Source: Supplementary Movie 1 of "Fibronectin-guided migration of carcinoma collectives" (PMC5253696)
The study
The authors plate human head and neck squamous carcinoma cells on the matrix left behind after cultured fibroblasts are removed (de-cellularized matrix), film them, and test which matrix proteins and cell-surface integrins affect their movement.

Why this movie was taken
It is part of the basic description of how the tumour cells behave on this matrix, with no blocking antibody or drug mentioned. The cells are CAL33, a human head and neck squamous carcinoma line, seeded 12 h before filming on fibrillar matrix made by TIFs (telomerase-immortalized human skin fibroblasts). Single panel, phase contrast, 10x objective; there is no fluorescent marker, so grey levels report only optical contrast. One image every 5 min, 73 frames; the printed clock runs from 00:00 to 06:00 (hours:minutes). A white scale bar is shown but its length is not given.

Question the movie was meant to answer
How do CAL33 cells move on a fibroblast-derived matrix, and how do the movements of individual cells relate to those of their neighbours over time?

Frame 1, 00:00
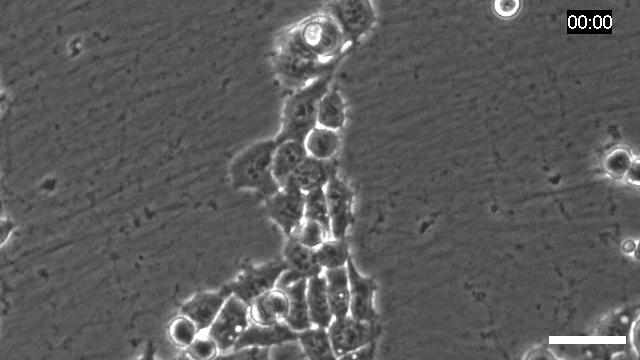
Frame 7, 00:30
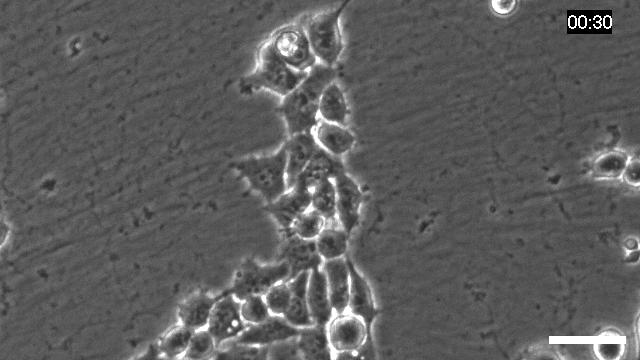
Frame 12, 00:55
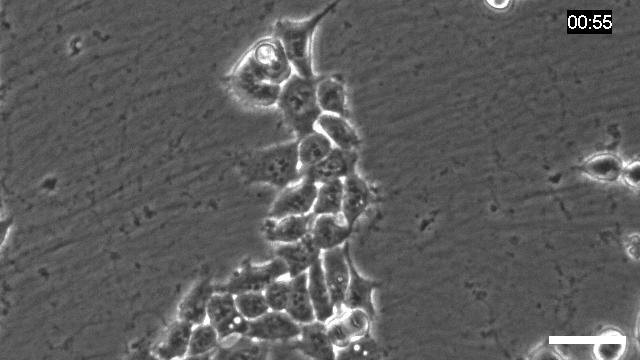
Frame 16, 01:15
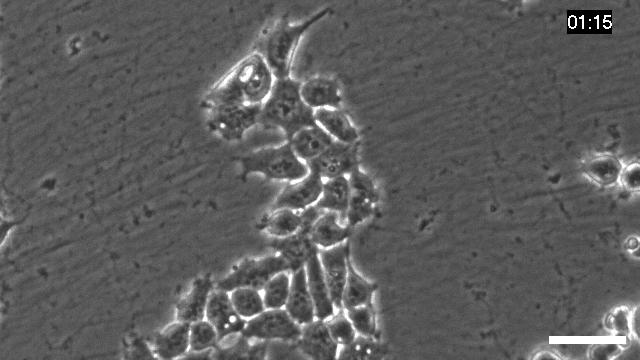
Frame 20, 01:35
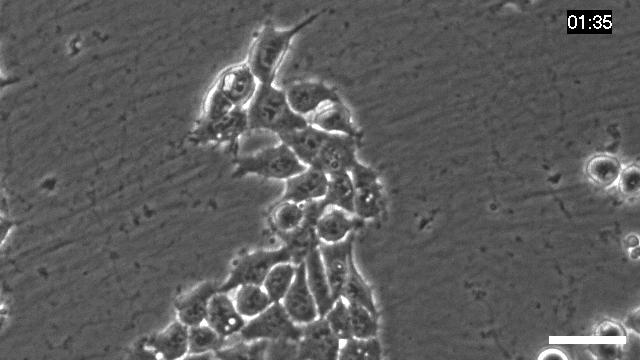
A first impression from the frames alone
The strand head shortens along its own axis and extends both ways along the fibril axis. Seen: at 00:00 the head is a column running across the substrate striations. By 03:00 to 03:20 it reaches much less far along the strand axis and about twice as far along the striations. Front cells move one way, upper mid-strand cells the other, and the former trailing cell slides inward toward the line. Inference: this resembles a bipolar convergent-extension-like reshaping of a cohesive group, not only one leader pulling followers. The fibrils may set an axis of extension without setting a direction. Established knowledge: aligned matrix can orient cell traction, and opposing tractions along one axis stretch a cohesive group.

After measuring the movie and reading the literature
Strand head turns sideways as blocks part
In one strand of carcinoma cells, the head turned from lying across the matrix fibres to lying nearly along them over 3 h 20 min, as five tracked cells moved one way and seven the other in coherent blocks, more than by the tissue narrowing and lengthening evenly.

What could not be tested comes first. There is one untreated movie, one strand and one fibril angle, with no matrix stain and no force measurement. The movement is seen; its cause is not.

What happens. At the start the head of this CAL33 strand is a column about two cells wide, standing across striations at 16-28 degrees. By 03:20 the same twelve cells form a row nearly along them: span across an 18-degree axis falls from 181 to 91 px and along it rises from 142 to 216 px. A separate mask agrees, drift is up to about 2.4 px, and dropping the one cell cut by the frame edge does not remove the effect. On the fibril axis the gain is 1.25-1.6 times, less than the reader's 'twice'.

How. Five of 12 cells go down-left and seven of 12 up-right, at any plausible fibril angle. Three front cells move about 148 px, two behind them about 55, seven others 46-82 the other way. The group turns without passing through a round shape, and spread along the fibrils inside each block is unchanged. Three blocks explain 98% of displacement variance against 88% for uniform strain; clustering finds the same blocks, and three blocks learned early predict the later motion better than uniform strain (0.89 against 0.74).

Evidence against. Blocks defined only by starting position do little or no better than uniform strain (0.80 and 0.86 against 0.81); two blocks learned early do worse (0.58); block membership shifts; and the last 20 minutes fit uniform strain better. The front five cells do re-pack locally. The main motion axis, 30-42 degrees, is off the fibrils, and 3 of 12 cells move more than 20 degrees off 22 degrees.

So 'both ways' and 'not only one leader' are supported, though without the front three most of the lengthening is lost. Tissue-wide convergent extension is the weaker reading, and guidance by fibrils is inference.

Other movies. Neither integrin-blocked movie shows strong opposed streams; the anti-αvβ6 cluster changes weakly in the same sense as its cells round up.

Literature. The paper describes movement in a single direction and plots tracks from a common origin without fibril angle or group shape; a reviewer questioned concerted motion. The nearest opened result is expansion of epithelial groups along aligned collagen (PMC11717197), with antiparallel streams on grooves (PMC9120158) close behind. What remains is one clear new case of a known kind.

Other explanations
(a) Tissue-wide convergent extension, about 15%. For: uniform strain fits well (0.877; stretches 1.36 and 0.22), equals position-only two blocks, and wins in the last 20 min; the front five cells re-pack through a nearly round stage (SD 45/21, 27/24, 46/11 px, ending at 24 deg), and 9 Delaunay edges are lost, 8 gained, 13 kept. Against: the seven-cell block does not lengthen along fibrils (span 74 to 66 px), and data-chosen blocks fit better.
(b) One leader with passive followers, about 5%. For: leaving out the front three cuts the gain to 94-to-124 px and the shortening to 103-to-94 px. Against: 7 of 12 cells go the other way.
(c) Passive swing of a cohesive rod, about 10%. For: 57 deg rotation in the polar fit and order along the column kept (Spearman 0.81). Against: rigid rotation explains 80% overall and only 37-41% late; the trio keeps its orientation.
(d) Direction unrelated to fibrils: untested, one strand and one angle; can hold alongside any of the above.
(e) Drift, or cells entering the field: excluded as main cause.

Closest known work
Nearest: PMC11717197 (opened), MCF10A clusters/monolayers on aligned collagen spread faster along the fibre axis, with left and right edges and velocity and strain-rate kymographs. Same: a cohesive group expanding along fibres. Different: larger sheet, not a narrow strand lying across the fibres. Left as new: only the turning of such a strand through opposed blocks, in one case.
PMC9120158 (opened): junction-dependent antiparallel streams of endothelium on grooves. Same: opposed collective motion on one axis. Different: confluent monolayer, grooves.
PMC10760762 (opened): tumour organoids elongate along aligned collagen. Same: group elongation along fibres. Different: organoids in hydrogel, shape measured, no block tracking.
PMC5394287 (abstract only): aligned architecture gives anisotropic traction in single cells; possible mechanism.
PMC5253696 (source, opened): directional cohort migration on this matrix.

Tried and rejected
Structure-tensor fibril angle varied widely with window and scale beside halos; replaced by line projection. First masks undersegmented flat cells or merged debris with the anti-αvβ6 cluster; redone. Optical flow under-reads fast cells, so used only to compare movies. Position-only blocks and two-block prediction did not beat uniform strain and are reported as evidence against. Speeds not given in micrometres because the scale bar is unlabelled. Delaunay edges under 75 px are not observed contacts.

